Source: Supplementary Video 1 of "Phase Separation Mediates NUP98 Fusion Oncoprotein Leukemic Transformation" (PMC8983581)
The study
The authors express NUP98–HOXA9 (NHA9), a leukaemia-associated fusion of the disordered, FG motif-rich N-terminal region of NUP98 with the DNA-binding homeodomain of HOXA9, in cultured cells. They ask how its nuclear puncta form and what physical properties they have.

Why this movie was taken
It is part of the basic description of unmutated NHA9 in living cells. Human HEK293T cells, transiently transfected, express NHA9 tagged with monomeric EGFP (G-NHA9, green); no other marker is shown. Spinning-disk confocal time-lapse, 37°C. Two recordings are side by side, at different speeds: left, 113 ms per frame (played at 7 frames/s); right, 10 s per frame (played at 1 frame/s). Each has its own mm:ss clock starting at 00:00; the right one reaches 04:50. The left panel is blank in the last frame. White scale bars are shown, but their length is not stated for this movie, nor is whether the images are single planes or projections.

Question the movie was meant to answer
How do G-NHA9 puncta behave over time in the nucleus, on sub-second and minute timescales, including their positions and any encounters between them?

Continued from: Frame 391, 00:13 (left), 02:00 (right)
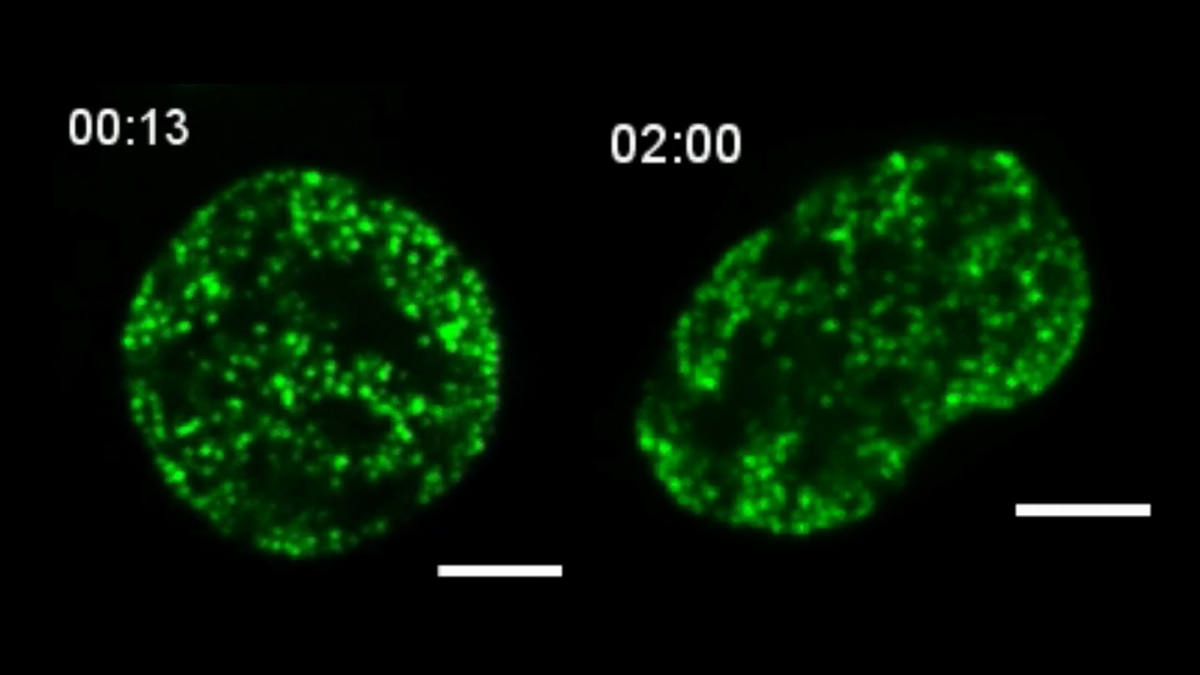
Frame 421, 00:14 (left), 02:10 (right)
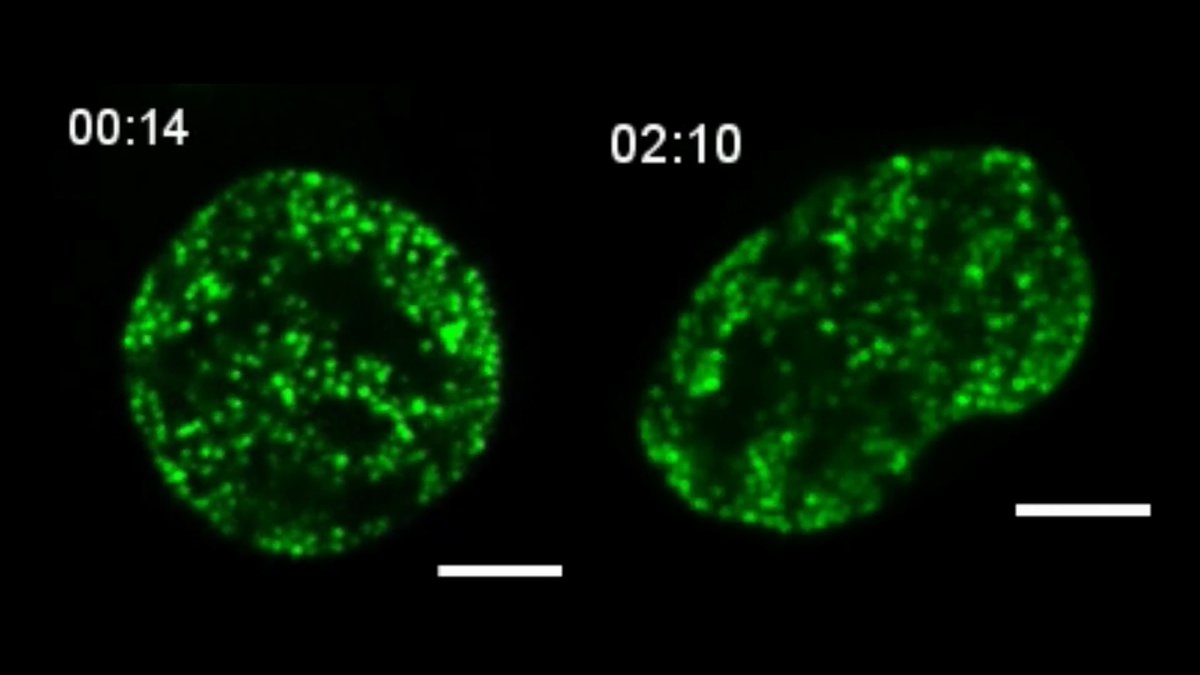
NHA9 assemblies in the right nucleus offer one candidate merger here, but the signal argues against it. In the upper lobe's interior, two neighbouring puncta of similar brightness at 02:00 are replaced by a single, slightly angular punctum at 02:10, near where the upper one sat. It carries about as much signal as the upper one alone, roughly half of what pooled protein would give. The lower punctum has probably left the focal plane instead.

That explanation fits the interior pair too. The bar that faded at 02:00 is bright and elongated again in the same place, with the irregular cluster back beside it. Its members had not dispersed, and the contact has now lasted about 110 seconds without rounding.

The upper lobe is still deforming. Its outer margin flattens, the bright patch at its corner opens into a curved row of puncta, and part of the rim blurs. The column of puncta inside the flattened margin largely keeps its relative positions, consistent with attachment to a connected chromatin network.

The angular patch at the end of the rim cluster looks more compact but has not rounded. In the left nucleus, puncta still only jiggle in place.

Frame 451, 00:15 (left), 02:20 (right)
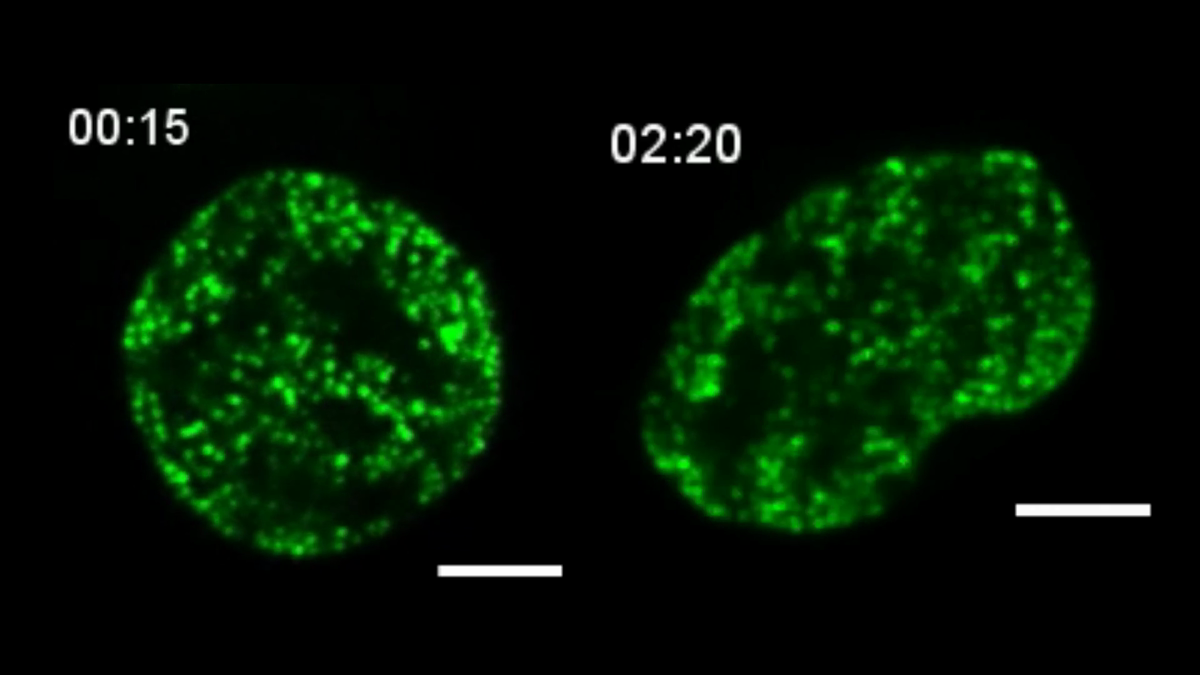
NHA9 assemblies at the end of the upper-left rim cluster in the right nucleus stay packed together without rounding. About 20 seconds after puncta gathered into the angular patch, it is blockier, with a bright lower part and a distinct upper part. A single free-flowing droplet should have relaxed toward a sphere, so this is more likely several assemblies crowded on neighbouring chromatin, or a body too viscous or tethered to relax.

Beside the indentation, a diffuse patch sharpens into an open, hook-like group of puncta. A similar group has come and gone there before; its return near the same place fits chromatin-bound puncta passing through focus better than repeated dissolution and assembly, though individual puncta cannot be matched.

The tall cluster below the dark territory becomes broader and more branched, while the faint isolated puncta within that territory barely move, so rearrangement remains local. In the left nucleus, puncta still only jiggle in place.

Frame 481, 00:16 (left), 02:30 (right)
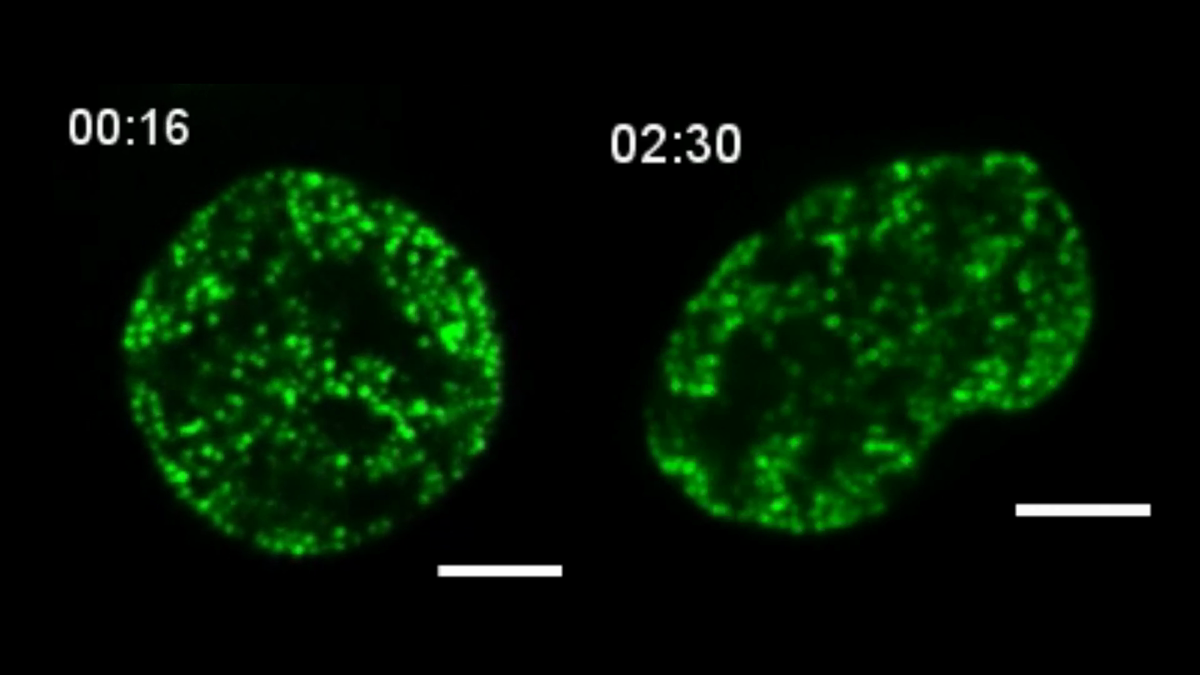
NHA9 assemblies at the end of the upper-left rim cluster in the right nucleus separate again rather than fuse. The blocky patch, compact at 02:20, opens by 02:30 into a bracket of smaller puncta around a dimmer centre. This favours a crowd of distinct assemblies over the alternative raised earlier, one body too viscous to round, although a depth shift could also have revealed gaps. The adjacent end of the lower lobe dims and blurs, so some tilt or deformation is likely.

In the upper lobe, the flattened outer margin bulges out again, showing that this deformation was also transient. The column of puncta just inside it stays beside the rim, with its members closer together or overlapping. Further in, a compact punctum looks more elongated, the opposite of relaxation toward a sphere, perhaps because a neighbour came close or into focus.

In the left nucleus, most puncta only jiggle, but a long-standing contact changes. Beside the smaller dark territory, a bright round punctum had sat against an elongated neighbour since the start. Within about half a second it fades to a haze, while the neighbour gains no signal. Its NHA9 was therefore probably not absorbed there; the punctum more likely left focus, though rapid loss of protein is possible.

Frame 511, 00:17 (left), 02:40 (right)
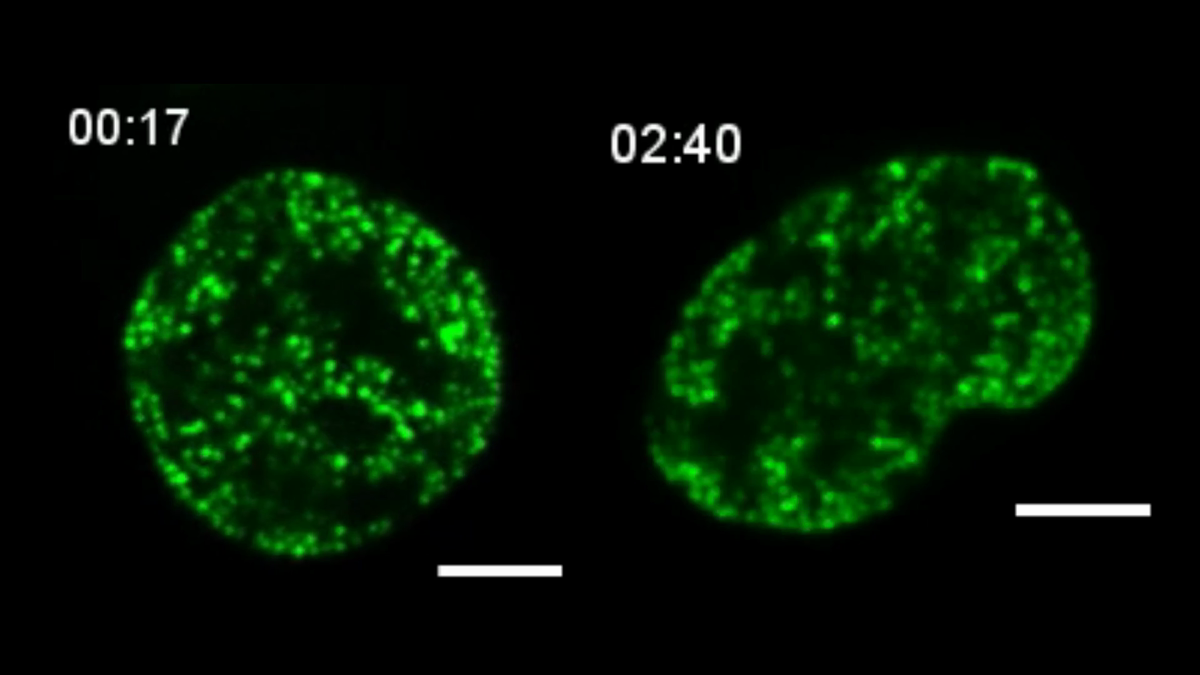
NHA9 assemblies in the right nucleus hold their order along a shared path, as chromatin-bound bodies should. Above the dark territory, a string of separate puncta keeps nearly the same sequence and spacing through this ten-second step. Its innermost punctum, the same one that had flickered above the interior pair, becomes about 40% brighter in place. No neighbour is seen joining it, so focus or recruitment of more NHA9 is more likely than fusion; one step cannot separate these.

The interior pair itself stops being a bar. After some 130 seconds of apparent contact without rounding, it and the cluster beside it open into dimmer, separate puncta around a dark centre. A crowd of distinct assemblies loosening, or tilting in depth, explains this better than a fused body.

The bracket of puncta at the end of the rim cluster opens further, and its bright lower edge now resolves into several small bodies. Beside the indentation, the bar in the hooked group stays elongated, with one end brighter, rather than rounding.

Two faint puncta inside the dark territory hardly move, so the interior is not being stirred. In the left nucleus, puncta still only jiggle in place.

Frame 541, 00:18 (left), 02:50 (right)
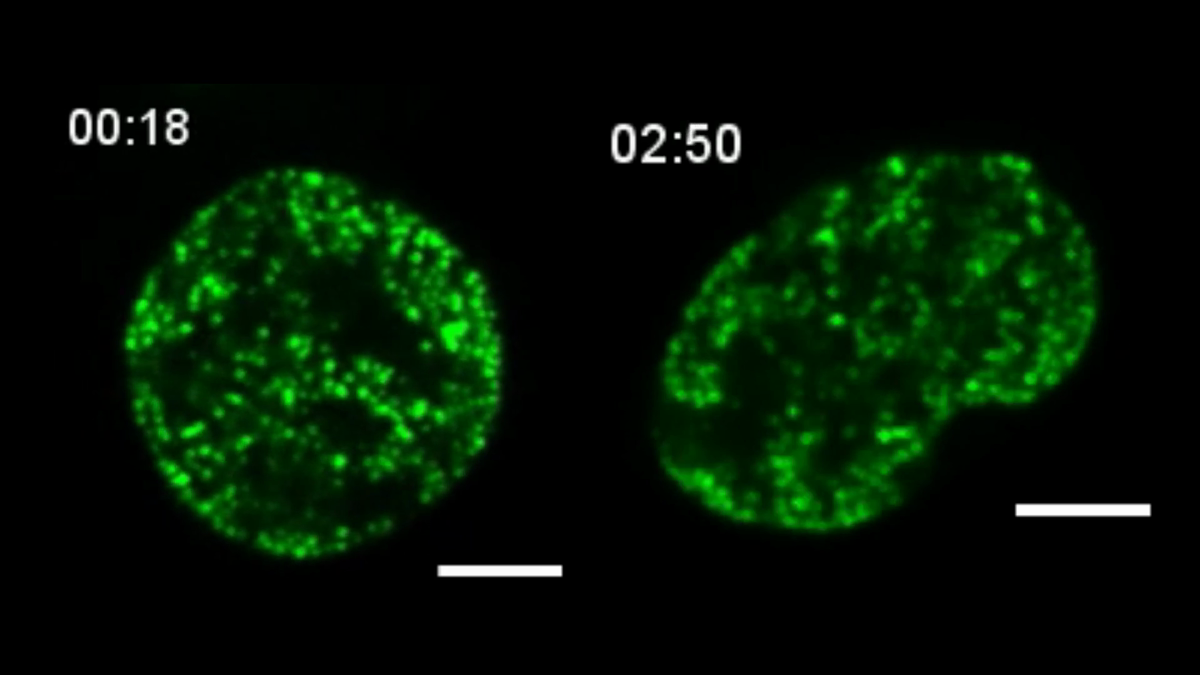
NHA9 assemblies beside the indentation of the right nucleus stay in contact without rounding. The bar in the hooked group, which had one brighter end at 02:40, is now brighter along most of its length but still elongated. Neighbours lying closer together or coming into focus could explain this, as could added NHA9, whereas completed liquid fusion should have shortened the bar.

At the lower edge of the dark territory, a sharp punctum and fainter companions stand out where little was visible ten seconds earlier. A weaker punctum had occupied nearly the same place at 02:20. The lower lobe's outer corner draws inward over the same step and nearby rim patches resolve into separate puncta. Return into focus is therefore likelier than new assembly, though one step cannot exclude it.

Higher up, the bright punctum ending the string keeps its place, and the open bracket keeps its shape, so the change is again local. In the left nucleus, puncta still only jiggle in place.

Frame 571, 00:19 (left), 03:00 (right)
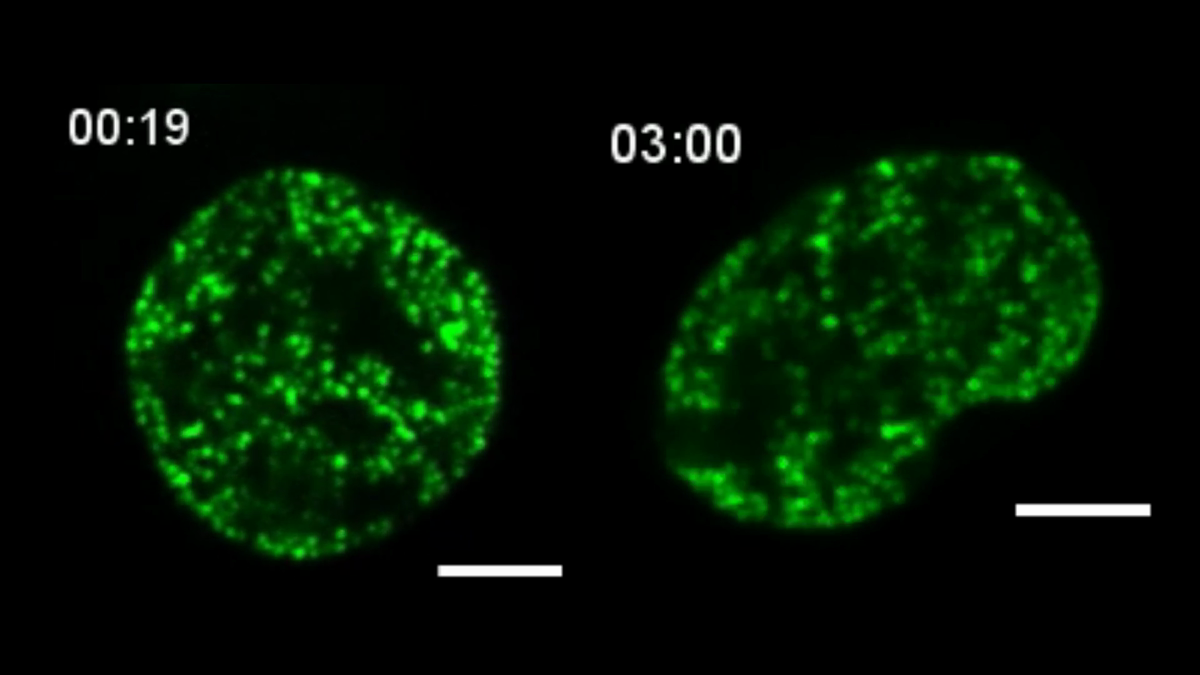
NHA9 assemblies at the lower edge of the right nucleus's dark territory fade without moving. The sharp punctum that appeared there at 02:50 is faint ten seconds later in nearly the same place. No neighbour visibly absorbs it, so a brief passage through focus now looks likelier than new assembly followed by dissolution. The bracket at the end of the rim cluster also dims, while the patch at the lower lobe's outer corner becomes brighter and blockier, again suggesting tilt or deformation.

Just below the inner end of the string, a ring of puncta around a dim centre loses its closed outline, and its lower side becomes an irregular patch. Rearranging or overlapping neighbours could explain this; no round product appears. The bar beside the indentation remains elongated, with one brighter end, and the string keeps its order and its bright final punctum, so local attachment persists despite the reshaping.

In the left nucleus, puncta still only jiggle in place.

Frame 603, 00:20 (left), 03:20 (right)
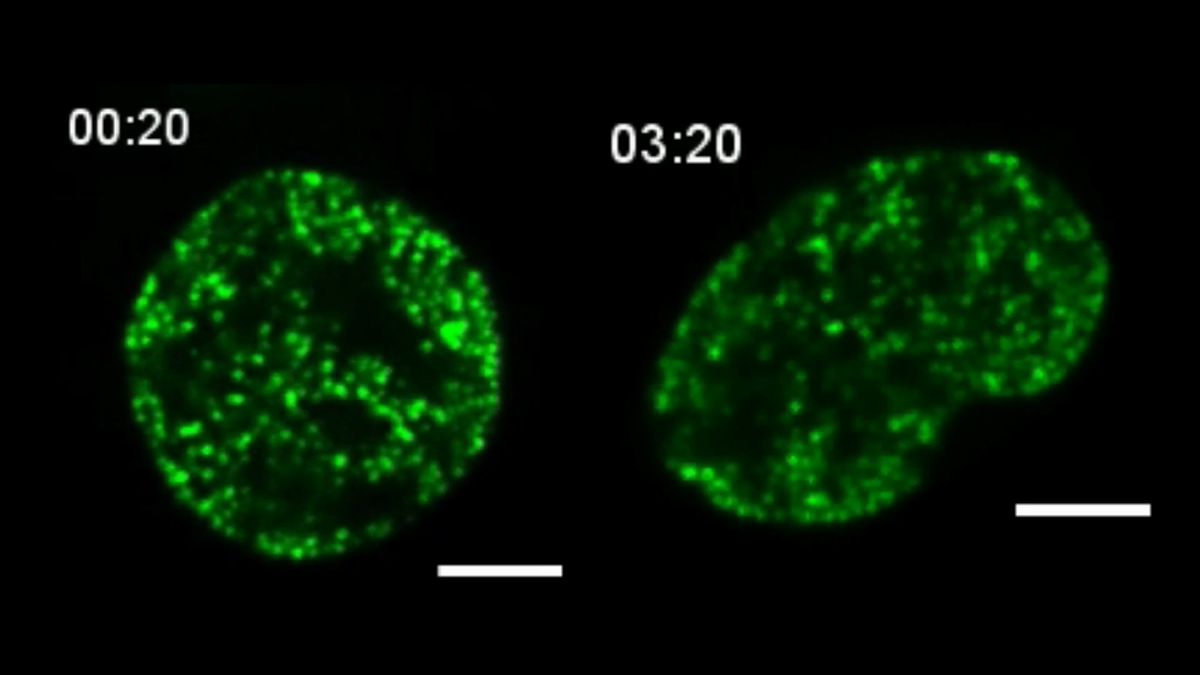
NHA9 assemblies in the hooked group beside the right nucleus's indentation separate rather than fuse. The bar that was bright along most of its length at 02:50 opens by 03:10 into an arch of distinguishable puncta, then dims by 03:20. It was therefore probably several neighbouring assemblies, although a depth shift could have exposed the gaps. Likewise, the tall cluster below the dark territory breaks up into separate puncta at 03:10 before blurring again.

The punctum at the lower edge of the dark territory, faint at 03:00, is bright again at 03:10 and still visible at 03:20, in nearly the same place. At 03:10 fainter companions form an upright row above it, and they partly fade by 03:20 without merging into it. Repeated fading and return fits persistent, anchored assemblies moving through focus better than dissolution and reassembly, though fluctuating NHA9 content remains possible.

The nucleus lengthens by about 1% by 03:20, and the bracket at the rim blurs, so deformation continues. The string's bright end shifts only slightly and becomes elongated, as if a neighbour overlaps it, but stays separate from the rest of the string. In the left nucleus, puncta still only jiggle in place.

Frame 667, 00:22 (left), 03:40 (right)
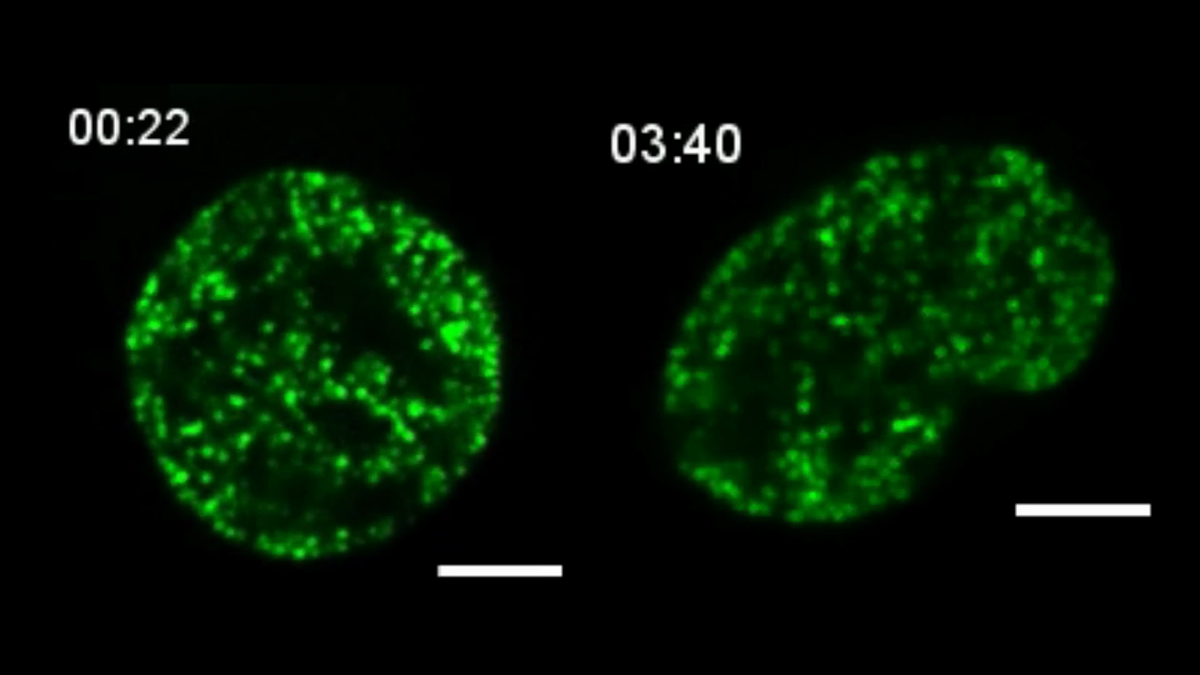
NHA9 assemblies at the lower edge of the right nucleus's dark territory line up as neighbours without merging. The upright row that stood above the anchored punctum at 03:10 and then partly faded is clear again at 03:30, and by 03:40 its members are brighter and still distinguishable. This looks like beads on a shared chromatin path moving through focus and shifting together, though the path itself is unlabelled and fluctuating NHA9 content cannot be excluded.

Beside the indentation, the dimmed hooked group gives a bright bar again at 03:30, still elongated ten seconds later. Having opened into an arch at 03:10, it supports reversible crowding or changing overlap rather than fusion. In the upper lobe, a bright punctum looks two-lobed at 03:30 and compact again at 03:40. Taken alone, either step could pass for splitting or fusion; together they suggest changing overlap or a depth shift.

The lower lobe's outer end retracts, undoing its earlier lengthening, the indentation deepens, and a notch reappears in the upper lobe's outer margin. The string's bright end dims slightly.

In the left nucleus, the largest bright body, beside the rim, still has three lobes after 22 seconds, so crowding there has not led to rounding either.

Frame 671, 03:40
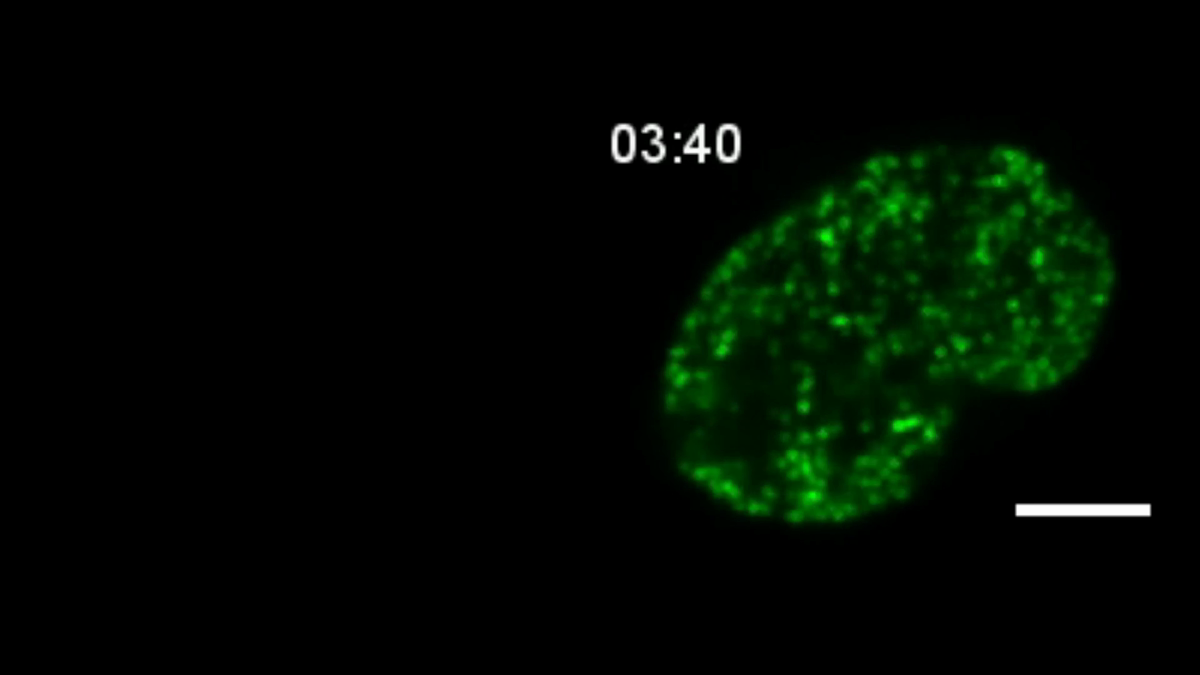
NHA9 assemblies have not visibly changed over this interval. The right nucleus is still at its 03:40 time point with the same arrangement of puncta, and the left nucleus is gone only because its recording ended, so its blank panel does not mean that NHA9 dissolved or was lost.

The left record therefore closes with about 22 seconds of local motion. Typical displacement grew to about 0.8% of the nuclear diameter in five seconds, then levelled off near 1%, as expected of confined bodies. Over 3 minutes 40 seconds, the right nucleus has shown puncta that repeatedly crowd, overlap and separate while it deforms, with no clearly resolved fusion. Its overall fluorescence has fallen by about 30%, probably through bleaching, so slow dimming there is not evidence of dissolution. Together the records favour assemblies anchored to chromatin, probably through the homeodomain, or caged by it, over droplets that drift and fuse readily.

Confinement does not make the puncta solid, nor does it identify the tether. In this study's mutant that cannot bind DNA, larger round droplets do fuse, yet they also keep their places over ten seconds. DNA binding therefore probably limits fusion, while crowding alone may slow movement. Photobleaching recovery would test internal exchange.

